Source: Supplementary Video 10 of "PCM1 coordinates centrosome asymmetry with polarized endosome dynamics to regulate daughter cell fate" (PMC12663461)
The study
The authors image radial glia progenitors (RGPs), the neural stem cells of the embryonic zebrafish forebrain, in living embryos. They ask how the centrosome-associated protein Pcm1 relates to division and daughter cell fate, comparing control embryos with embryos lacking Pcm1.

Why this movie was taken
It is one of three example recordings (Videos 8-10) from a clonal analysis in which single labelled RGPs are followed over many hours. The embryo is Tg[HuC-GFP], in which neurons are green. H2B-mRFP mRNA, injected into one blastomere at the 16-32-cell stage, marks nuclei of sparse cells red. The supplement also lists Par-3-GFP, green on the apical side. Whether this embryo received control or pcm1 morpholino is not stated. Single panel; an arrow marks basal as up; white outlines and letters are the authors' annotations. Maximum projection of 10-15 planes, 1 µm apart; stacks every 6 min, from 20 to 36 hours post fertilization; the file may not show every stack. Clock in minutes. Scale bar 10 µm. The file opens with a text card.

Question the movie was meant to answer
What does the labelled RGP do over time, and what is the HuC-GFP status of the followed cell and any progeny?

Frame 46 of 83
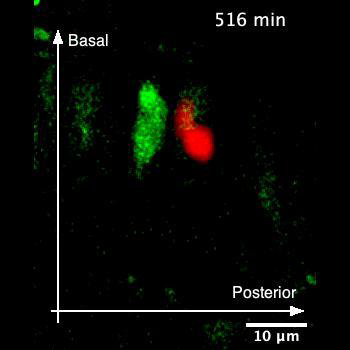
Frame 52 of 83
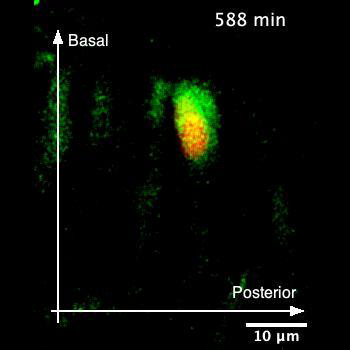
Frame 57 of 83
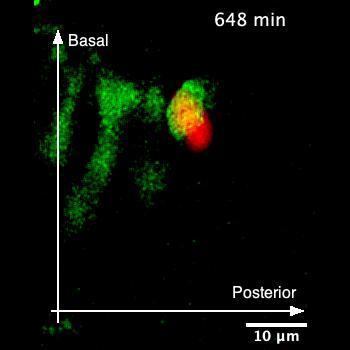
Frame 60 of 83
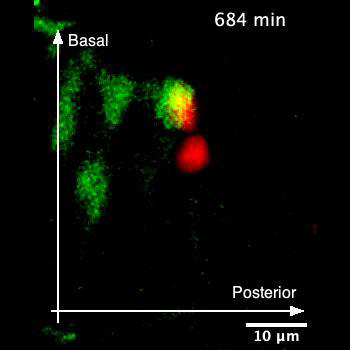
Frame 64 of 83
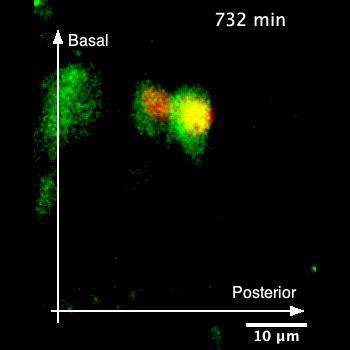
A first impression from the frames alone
Sisters of a two-neuron division appear to switch on HuC hours apart. Seen: one daughter has GFP from 516-588 min, while its sister, clearly separate at 672-696, has none detectable. Both carry overlapping GFP from 732. Inference: an outcome scored as symmetric at the endpoint may pass through a long asymmetric state. A clone scored at about 696 min would look like one neuron plus one HuC-negative cell. The lag could reflect unequal Notch signalling, unequal inheritance or slower maturation. The exact lag is unreliable because the second signal appears when the nuclei's identities become unclear.

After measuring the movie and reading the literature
Sister neurons look unequally green for an hour
In the one two-neuron division filmed, one daughter shows the green neuron marker for at least an hour while its sister shows none, but the sudden 12-minute change that ends this state comes with a jump of the whole picture, so the true delay between the sisters cannot be read from this movie.

The test that would settle this, GFP per nucleus in the original 3D stacks across several two-neuron clones, cannot be run here. There is one such clone in the movies, so every claim below is about 1 of 1.

A labelled forebrain progenitor divides at the apical side at about 252-300 min, and its two daughters rise to the neuronal layer. Neither nucleus carries green at 408-504 min. Green appears on the upper daughter from 516 min. In 6 of 6 frames where the daughters are clearly apart (660-720 min) the upper has median green 116-217 and the lower 1-2; 93-100% of the lower nucleus is dark, while dim neighbours are still visible. In 20 of 20 frames from 732 min both are green. The first reader's description is right.

The step from one to two is less secure. It occurs in a single frame with the largest whole-picture change of the movie; neighbours change too. Pairing nuclei by red level and position makes the dark sister jump from 1 to 223 while the bright one drops from 217 to 107. Protein synthesis would not do that. Crossed identities, different planes or a green body shared in projection could. In Video 9 the one daughter that becomes a neuron brightens slowly, over about four hours. The beginning is uncertain as well: a bright unlabelled neuron sat directly basal to the clone, vanished in one step at frame 37, and green reappeared near the same place at 516-540 min. Video 8 shows that a neighbour's green can cover nuclei scored as progenitors. From 516 to 720 min the lower nucleus is dark in only 12 of 18 frames; in the other six the nuclei overlap.

Seen: an unequal state of about an hour in projection. Inferred: that it lasted some three hours and reflects late onset in one cell. Untested: any mechanism, and any difference between control and morphant.

The source paper prints this state: Fig. 3d, N/N row, has one positive and one negative daughter at '300 min' and two unequal positives at '420 min'. The text does not discuss it and scores endpoints. Figure and movie clocks seem to disagree by about 168 min (by-eye matching), another reason not to quote a lag.

Sister neurons with different marker onset are known: mouse basal progenitor daughters at 24 and 72 min, and Notch-dependent delay of a BMP reporter between zebrafish pineal sisters. The caution about early scoring is sensible but ordinary. N/N divisions were 19% of 72 control and 49% of 45 morphant clones, so the authors' own stacks could decide it.

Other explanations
These can overlap, so the figures do not sum to one.
(a) Projection: some or all of the early green is an unlabelled HuC+ neighbour over the upper nucleus (about 0.25). For: a bright neuron sat just basal to this clone until frame 36, vanished in one step, and green reappeared at 516-540 min; green first appears basal and to one side; at 684-696 min 19-22% of the upper nucleus lies outside the green; in Video 8 a neighbour's green covers nuclei scored P (90th percentile G 212 at frame 75, 61 at frame 84, 151 at frame 87; the two daughters are merged in some frames). Against: at 660-672 and 708-720 green covers 98-100% of the upper nucleus.
(b) Plane choice or depth hides GFP of the lower sister at 648-720 (about 0.1). For: it is dim in red at 696; channels were taken sequentially. Against: its red is strong in the other five separated frames.
(c) Display clipping: the lower sister has weak GFP below black level (about 0.3, compatible with the best explanation). For: background is clipped to 0-1 and red does not fade as in Videos 8-9, which suggests rescaling. Against: dim neighbours stay visible.
(d) Unequal Notch or determinant inheritance delays one sister (under 0.15; untested).
(e) Near-simultaneous onset in both (about 0.1): needs (a) or (b).

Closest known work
PMC12663461 (opened): apparently the same clone, unequal stage shown in Fig. 3d, not discussed.
PMC2398773 (opened), nearest independent result: live imaging of mouse cortex; a basally dividing progenitor makes two neurons, both Tubb3-mGFP+ 'albeit with a different onset' (24 and 72 min). Same: sisters of a two-neuron division switch on an early neuron reporter at different times. Differs: species, marker, progenitor type, shorter lag.
PMC6372210 (opened): zebrafish pineal; sisters of photoreceptor progenitors switch on a BMP reporter at different times after the last division, and this needs Notch. Same idea of delay between sisters; different reporter and tissue, tested mechanism.
PMC7679139 (opened): zebrafish retina; Ath5+/Ath5- sisters via Notch and endosomes; the negative sister does not enter the Ath5 lineage in the next cycle, so it is a fate difference and not a lag.
PMC5356445 and PMC12706016: abstracts only.
What is left as new: only a possible length of the lag (hours) for HuC in zebrafish forebrain sisters, which this movie cannot establish.

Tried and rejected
Per-nucleus G with a two-component split: trusted only where nuclei are apart. Frame-to-frame field correlation to find view jumps. Pairing nuclei across frames 63-64 by red level and position: gives an exchange of green level, so no onset was read. Video 9 as positive control: watershed failed to separate the sisters; the two-component split is imperfect and sometimes shares signal between them, but shows a slow rise. Numeric matching of figure panels to frames: the figure file is not in the sandbox, so matching was by eye. Neighbour-normalised GFP was not used because neighbours enter and leave the projection. Six literature searches found no HuC onset lag in zebrafish forebrain sisters; they cover titles and abstracts only.

